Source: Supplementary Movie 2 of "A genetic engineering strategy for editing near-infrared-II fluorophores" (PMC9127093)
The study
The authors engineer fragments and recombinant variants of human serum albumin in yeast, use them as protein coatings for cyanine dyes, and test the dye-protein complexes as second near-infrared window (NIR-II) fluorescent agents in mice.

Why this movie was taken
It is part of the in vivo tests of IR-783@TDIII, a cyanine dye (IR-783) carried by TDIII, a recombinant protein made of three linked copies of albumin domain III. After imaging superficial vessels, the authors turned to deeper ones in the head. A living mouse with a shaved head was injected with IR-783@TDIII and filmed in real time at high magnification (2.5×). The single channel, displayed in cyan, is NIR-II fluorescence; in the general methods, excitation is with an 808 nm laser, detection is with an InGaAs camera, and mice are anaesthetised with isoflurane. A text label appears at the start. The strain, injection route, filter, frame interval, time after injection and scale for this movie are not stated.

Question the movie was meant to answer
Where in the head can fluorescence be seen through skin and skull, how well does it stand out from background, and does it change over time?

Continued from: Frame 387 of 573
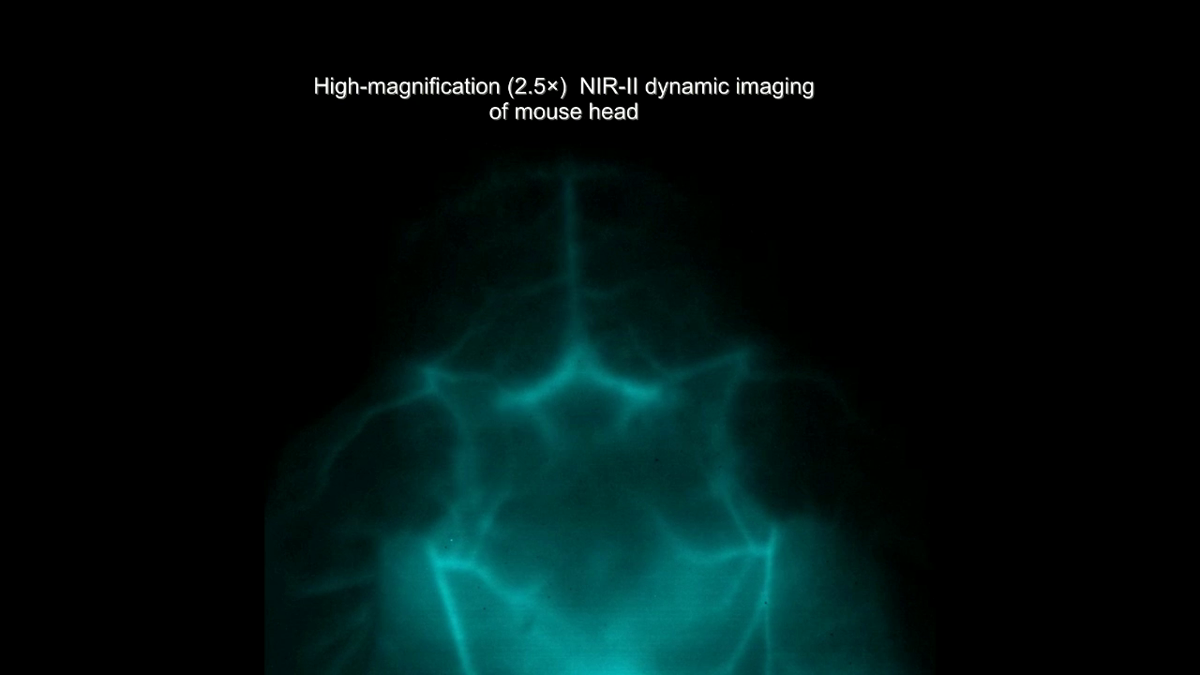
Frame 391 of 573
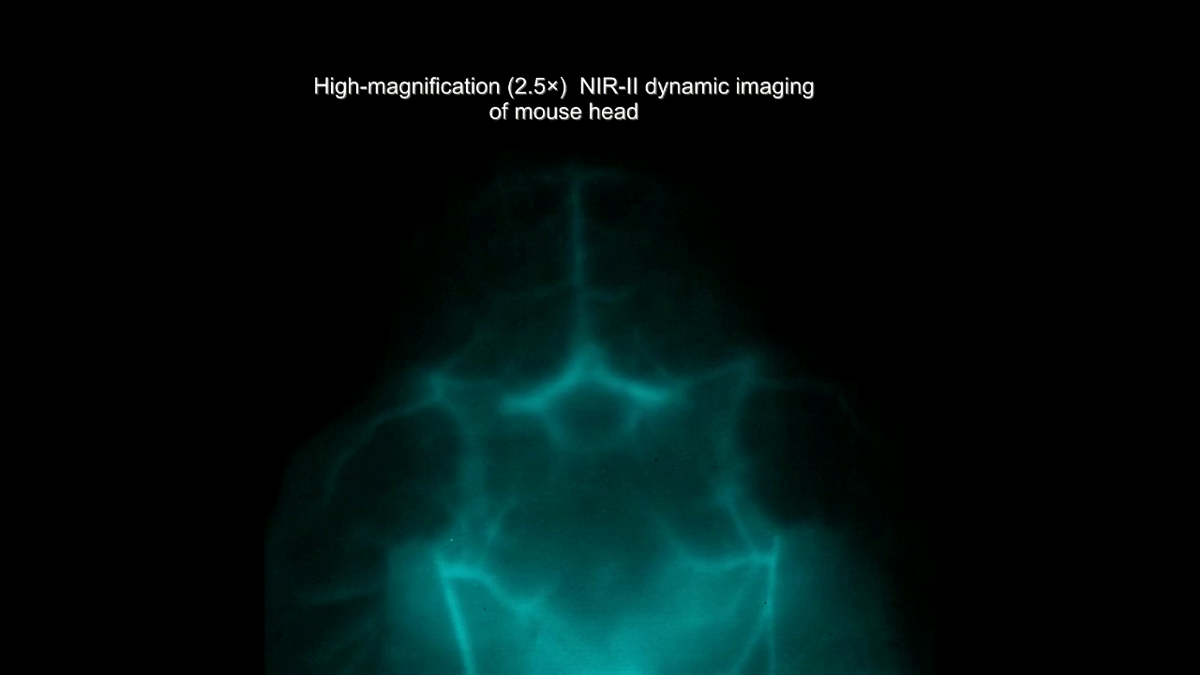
The mouse's head moves in a quick out-and-back jerk on top of the slow drift of the last note. It swings sideways and toward the nose, swings farther to the side, then partly returns while slipping tailward, ending to one side of its start and slightly tailward. The confluence swings nearly twice as far sideways as the neck veins, suggesting the head pivots on a less mobile neck. The jerk far exceeds the small movement of each regular breath; a gasp or handling could cause it, and the movie cannot tell which.

IR-783@TDIII keeps its overall distribution in sinuses and neck veins. However, the paired cerebellar streaks now curve together into a faint arch enclosing a darker centre. The arch appears with the first swing and is still there as the head returns, which is too abrupt for filling or leakage. A change in head tilt or overlying neck tissue more likely exposes small veins or a muscle margin differently. This qualifies my earlier view that the streaks keep a fixed shape; their depth remains unresolved.

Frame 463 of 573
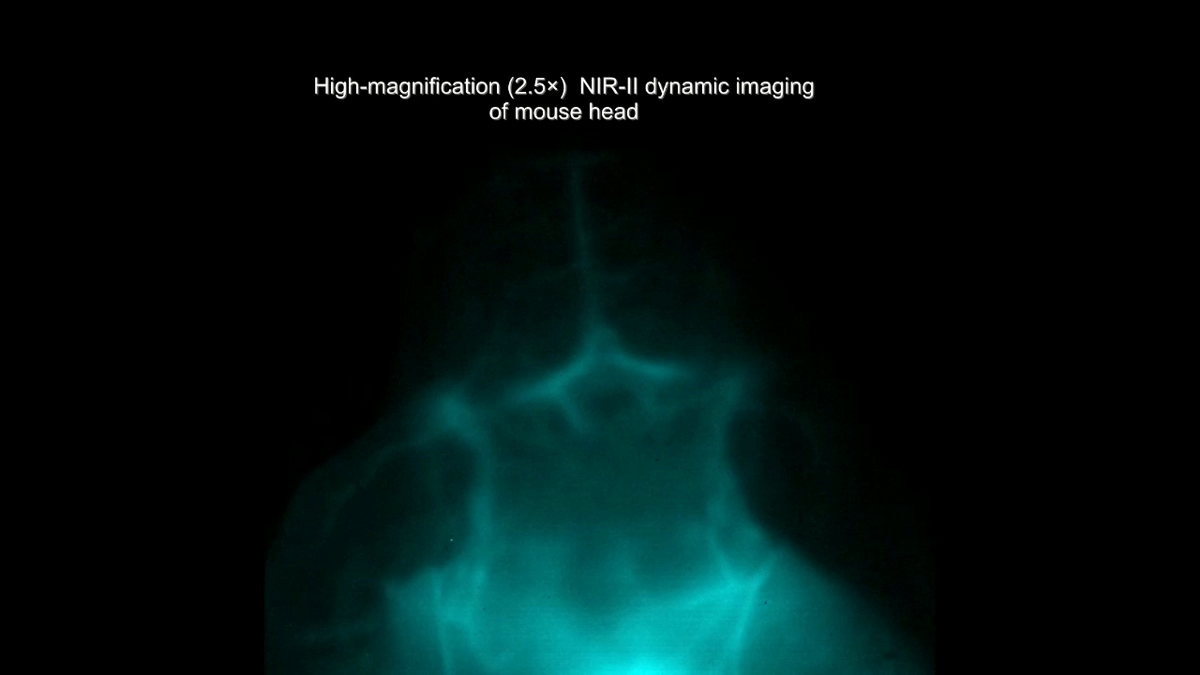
The mouse's head settles tailward, then holds almost still apart from regular breathing, which tugs the skull slightly every 12 or 13 frames as before. While it is still, the bridging and auricular veins are crisp again, so their earlier fading reflected motion or position rather than loss of IR-783@TDIII. The transverse sinuses barely change in brightness, so plasma dye is nearly steady. The cerebellar arch soon reopens into two streaks.

Near the end the posture differs sharply from one frame to the next. The recording's rhythm of repeated frames slips only at this point, so a cut or pause with unseen time is likely. The sinuses now lie closer to the nose, and the ear bases only about half as far forward. Over the next frames the ear bases slip back while the skull stays forward, as if loose skin slides over it. Handling, a gasp or a waking movement could each do this.

The neck is about two fifths brighter while its veins blur, and the sinuses look thinner and dimmer. Tissue raised into brighter laser light and out of focus probably explains much of this. If time is missing, however, some tissue uptake or fall in plasma dye cannot be excluded. The streaks still follow the sinuses rather than the ear bases, favouring skull-attached tissue or deeper veins over loose scalp, without showing leakage.

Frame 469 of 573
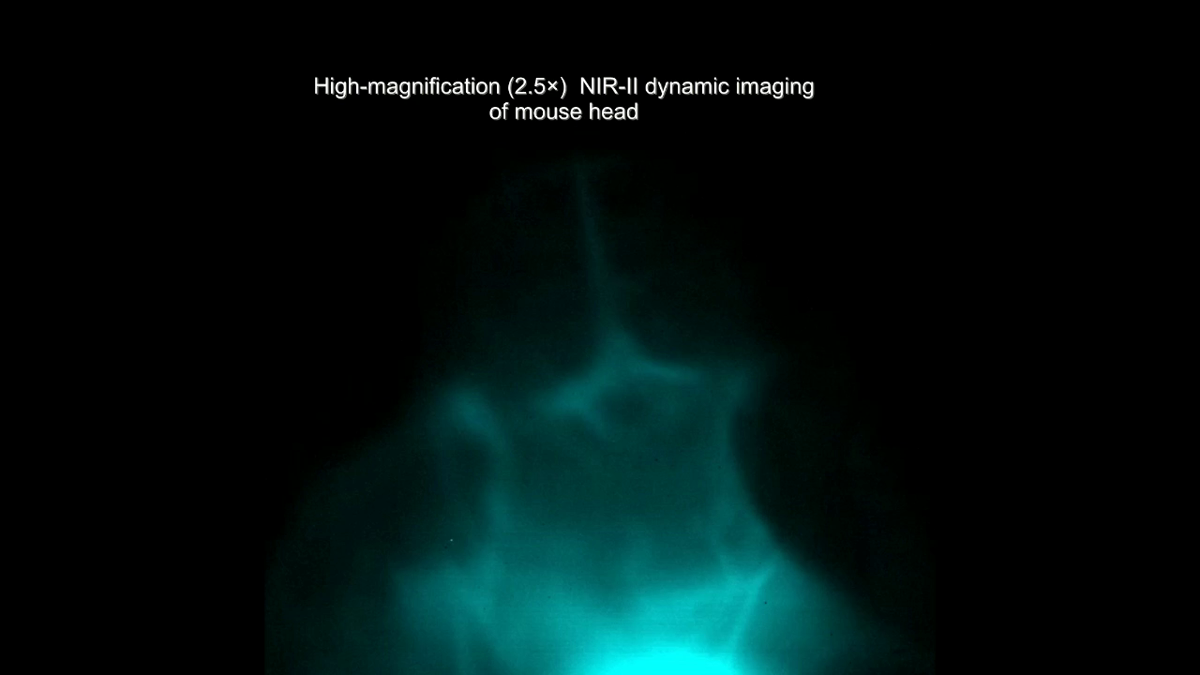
The mouse's head makes a forceful lurch, so it has left the quiet posture of the earlier stretch. The head first drops tailward, then swings sideways. The sinuses travel farther than the neck veins, suggesting the skull pivots on a steadier neck. It then snaps noseward and partly back toward the midline. A deep gasp under isoflurane or returning muscle tone could drive this, though handling cannot be ruled out.

The neck dims when the head drops and brightens past its earlier level with the final lurch, when the sinuses and auricular veins blur. This reversal supports tissue rising into brighter light and out of focus, rather than IR-783@TDIII flooding in. Before the final lurch, the bridging and auricular veins are sharp, so the complex remains in those vessels.

This time the ear bases move noseward with the skull and about as far, so the skin is carried along rather than left behind. The cerebellar streaks again travel with the sinuses, giving no sign of leakage.

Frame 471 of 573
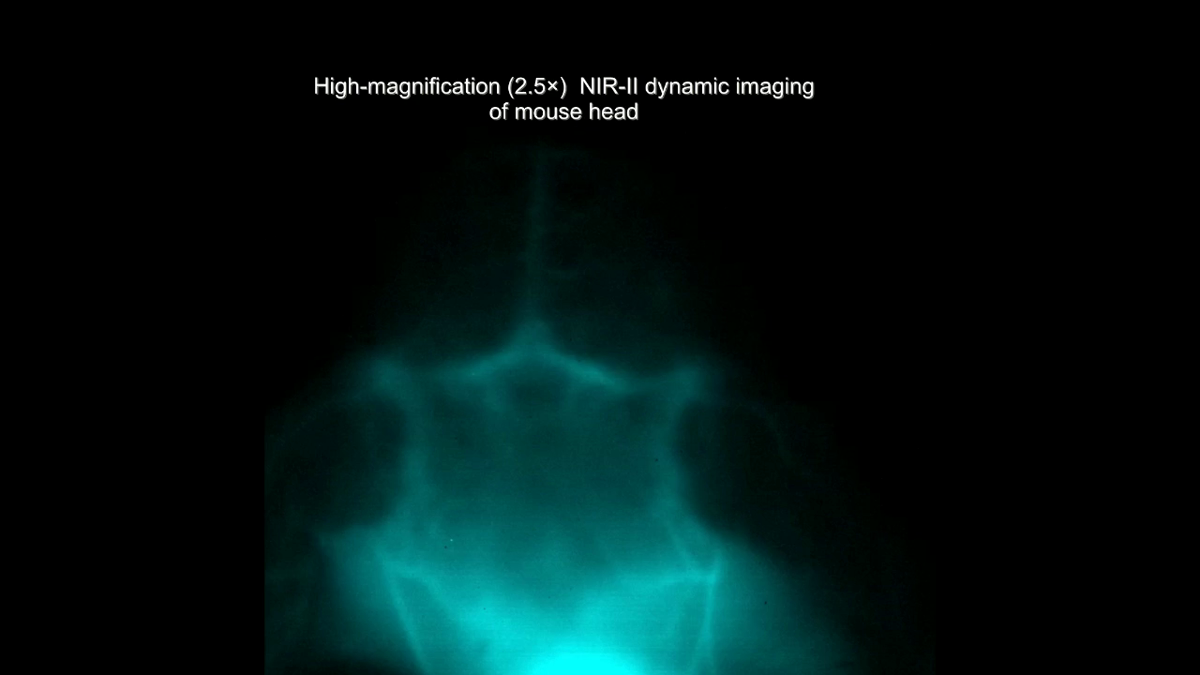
The mouse's head swings back into line with its neck after the lurch, in one abrupt step. The sagittal sinus straightens toward the body axis and the transverse sinuses and ear bases become nearly level. The confluence swings about twice as far as the sinus's rostral end, with the neck moving to the same side, so the neck and back of the skull carry the head. A dark rounded edge now just intrudes over one shoulder, probably a finger or tool, so handling becomes a likely cause, although recoil after a gasp or returning muscle tone remains possible.

IR-783@TDIII remains in the vessels: neck veins on both sides sharpen, and faint bridging and auricular branches reappear. The lopsided cerebellar streaks regain their paired form, supporting a posture effect rather than leakage.

The neck's brightest patch moves with the animal and stays intense as the veins sharpen. This qualifies my last note: raised tissue may contribute, but blood-rich shoulder tissue, perhaps including interscapular brown fat, drawn into view is another possibility, and defocus matters less.

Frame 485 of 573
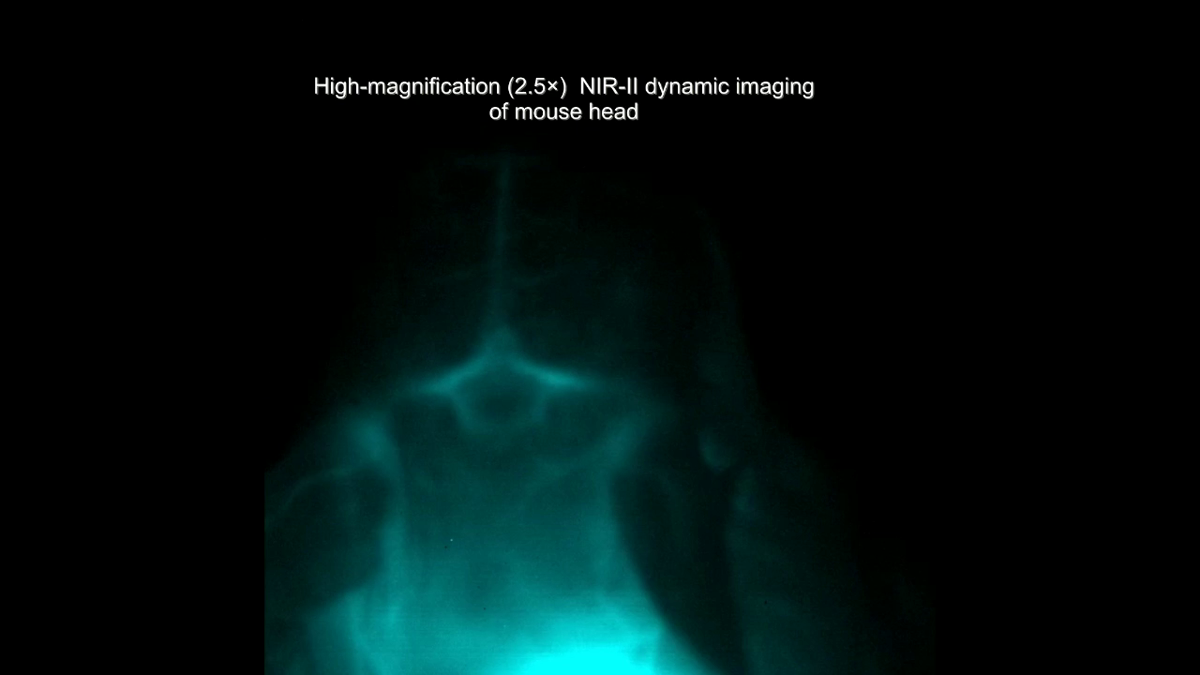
The mouse is being handled: a smooth, non-fluorescent, rounded object, probably a gloved finger or tool, covers one shoulder, stays as the head begins to shift, then withdraws. A faint outline then appears beside the head on the other side, perhaps a second contact or a displaced ear. This makes handling the likelier cause of the recent lurches, though gasps or waking movements remain possible for those before the object appeared.

The ear bases slide well tailward and the neck narrows on the side of the outline, while the sinuses shift mainly sideways. Loose skin is probably being drawn back over the skull as the head tilts. The neck veins drop out as this tissue moves, not because IR-783@TDIII leaves them.

The paired cerebellar streaks join into a sharp ring behind the confluence, around a darker centre. The ring keeps close to the sinuses as the ears move, supporting deeper veins or a muscle margin uncovered by the new posture. Its sharpness and abruptness argue against leakage. The transverse sinuses look crisper, and the bridging veins remain labelled.

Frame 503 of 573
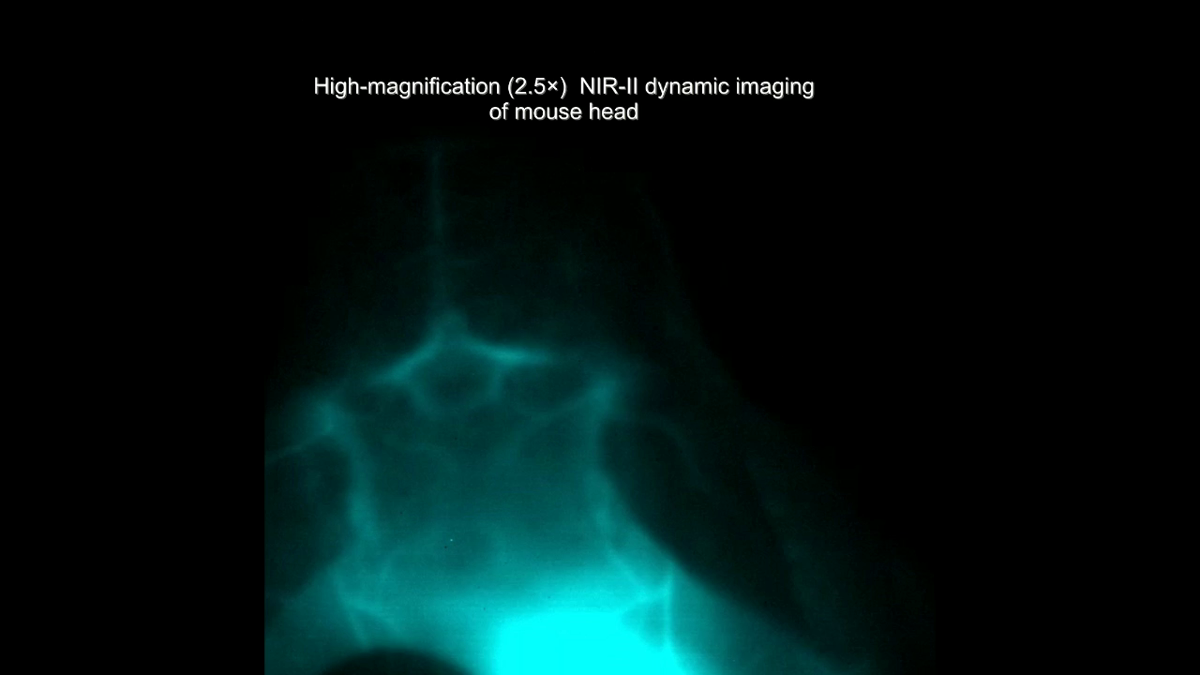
The mouse is still being moved by handling, and its head rolls away from one side, holds, then returns noseward. As the sinuses shift sideways and tailward, a cheek-like contour and a rounded, fluorescent structure emerge beside the ear. They travel with the head but less far, so my earlier second contact was more likely the ear base and side of the face turned into view, though light reflected from a glove remains possible. After the hold they abruptly drop out, and a dark rounded object, probably a finger or tool, reappears over one shoulder.

The return brings the blood-rich shoulder region back into view, with saturated signal and sharp superficial veins; it had dimmed as the body slid tailward. This reversal supports regional anatomy and uneven illumination rather than new uptake of IR-783@TDIII. A fine vessel also reappears in the ear.

The cerebellar ring tilts with the transverse sinuses and keeps its narrow walls, so it is probably a set of veins or a muscle margin fixed to the skull, not spreading leakage.

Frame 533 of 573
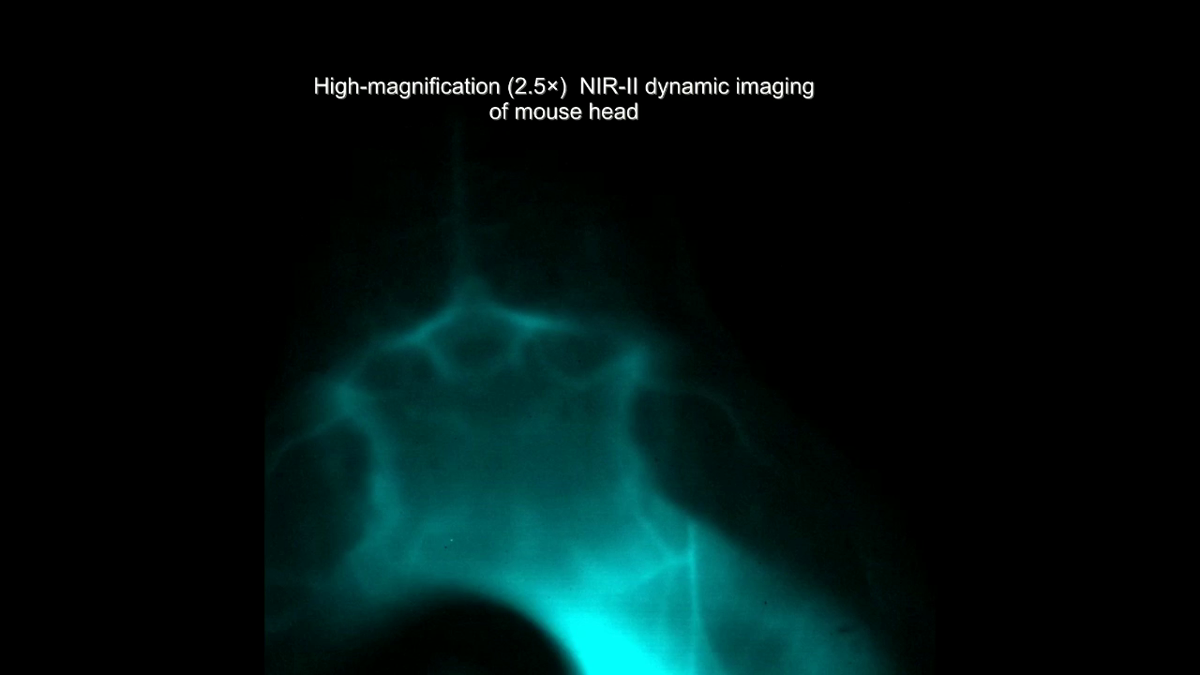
The handler is sliding the mouse's loose skin over its skull, while IR-783@TDIII stays within the same vessels. The probable finger or tool first withdraws, uncovering labelled shoulder veins. The ear bases then slip tailward as the sinuses move slightly noseward, opening a gap between them, and this posture holds. When the object returns and covers more of the shoulder, the head, ears and neck shift noseward together and the gap closes. The timing suggests that it pushes the body forward, strengthening the handling explanation.

The sliding helps sort vessels by layer. The ring behind the confluence stays with the sinuses as the ears separate, so it is probably attached to the skull or deeper. A curved vessel beside one ear base travels with the ear, so it probably drains loose scalp or ear tissue.

The sagittal sinus dims toward the nose as it moves out toward weaker light, which explains the loss better than clearance. The ring's narrow walls still give no sign of leakage.

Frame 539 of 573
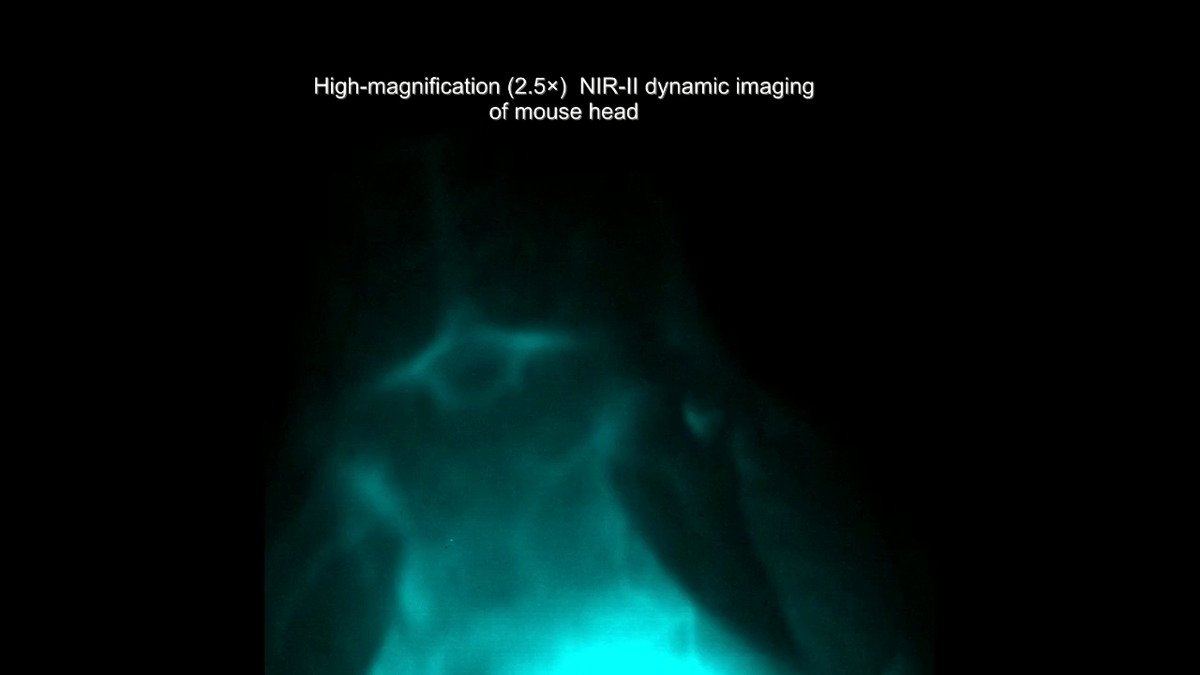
The handler's probable finger or tool withdraws in steps, and the mouse's loose skin slides tailward with it. The ear bases slip back and their gap from the nearly stationary sinuses widens. Only in the last step does the skull clearly follow: the confluence drops tailward and sideways, and the sagittal sinus tilts. A faint crossbar, probably the rostral confluence, comes into view at its front end. This reverses the forward push of the last note and strengthens handling as the driver.

The ear-base bands had seemed to form side loops with the transverse sinuses, but those loops open as the layers separate. They were therefore probably scalp or ear margins lying over the sinuses rather than true vascular connections. The ring stays with the confluence, as before.

A small bright structure and a cheek-like contour abruptly emerge beside one ear, probably as the head rolls, though a reflection is possible. The shoulder's superficial vein shortens as it slides out of view, and nothing suggests that IR-783@TDIII has been redistributed.

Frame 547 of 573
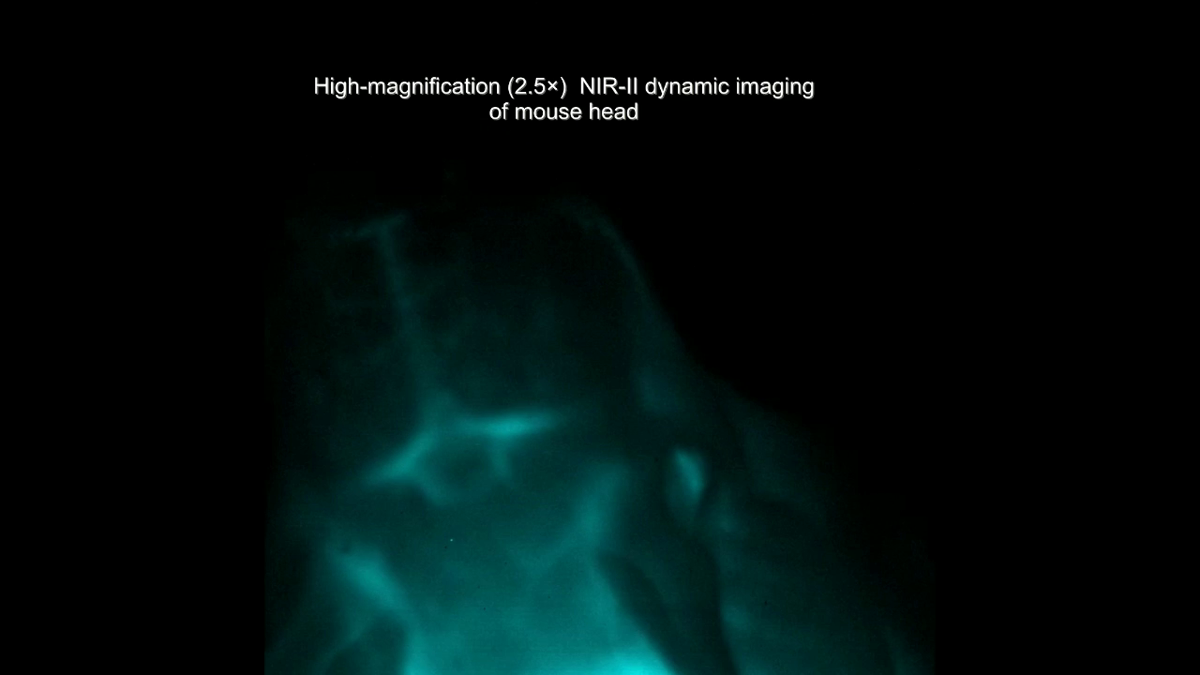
The mouse's whole head is now being drawn tailward, with skull and skin moving together. The head drops furthest in the first, blurred movement, then keeps going in several further large moves to the end of this stretch. The sinuses and ear bases travel similar distances, so the skin-over-skull sliding of the last note has largely given way to movement of the body as a unit, probably pulled by the handler, though a postural slip is possible.

The return supports the view that the sagittal sinus dimmed because of its position. As its nose end moves back toward stronger light, the sinus and rostral confluence reappear, with faint bridging branches beside them. IR-783@TDIII had not been lost there. The saturated shoulder simply slides out of view.

The ring's walls follow the sinuses, but its rear edge weakens, leaving mainly two short streaks at the sides. This corrects my view of one skull-fixed ring: the rear arch probably depends on overlying neck tissue. The structure beside the ear enlarges and moves with the animal, suggesting an ear fold rather than new filling.

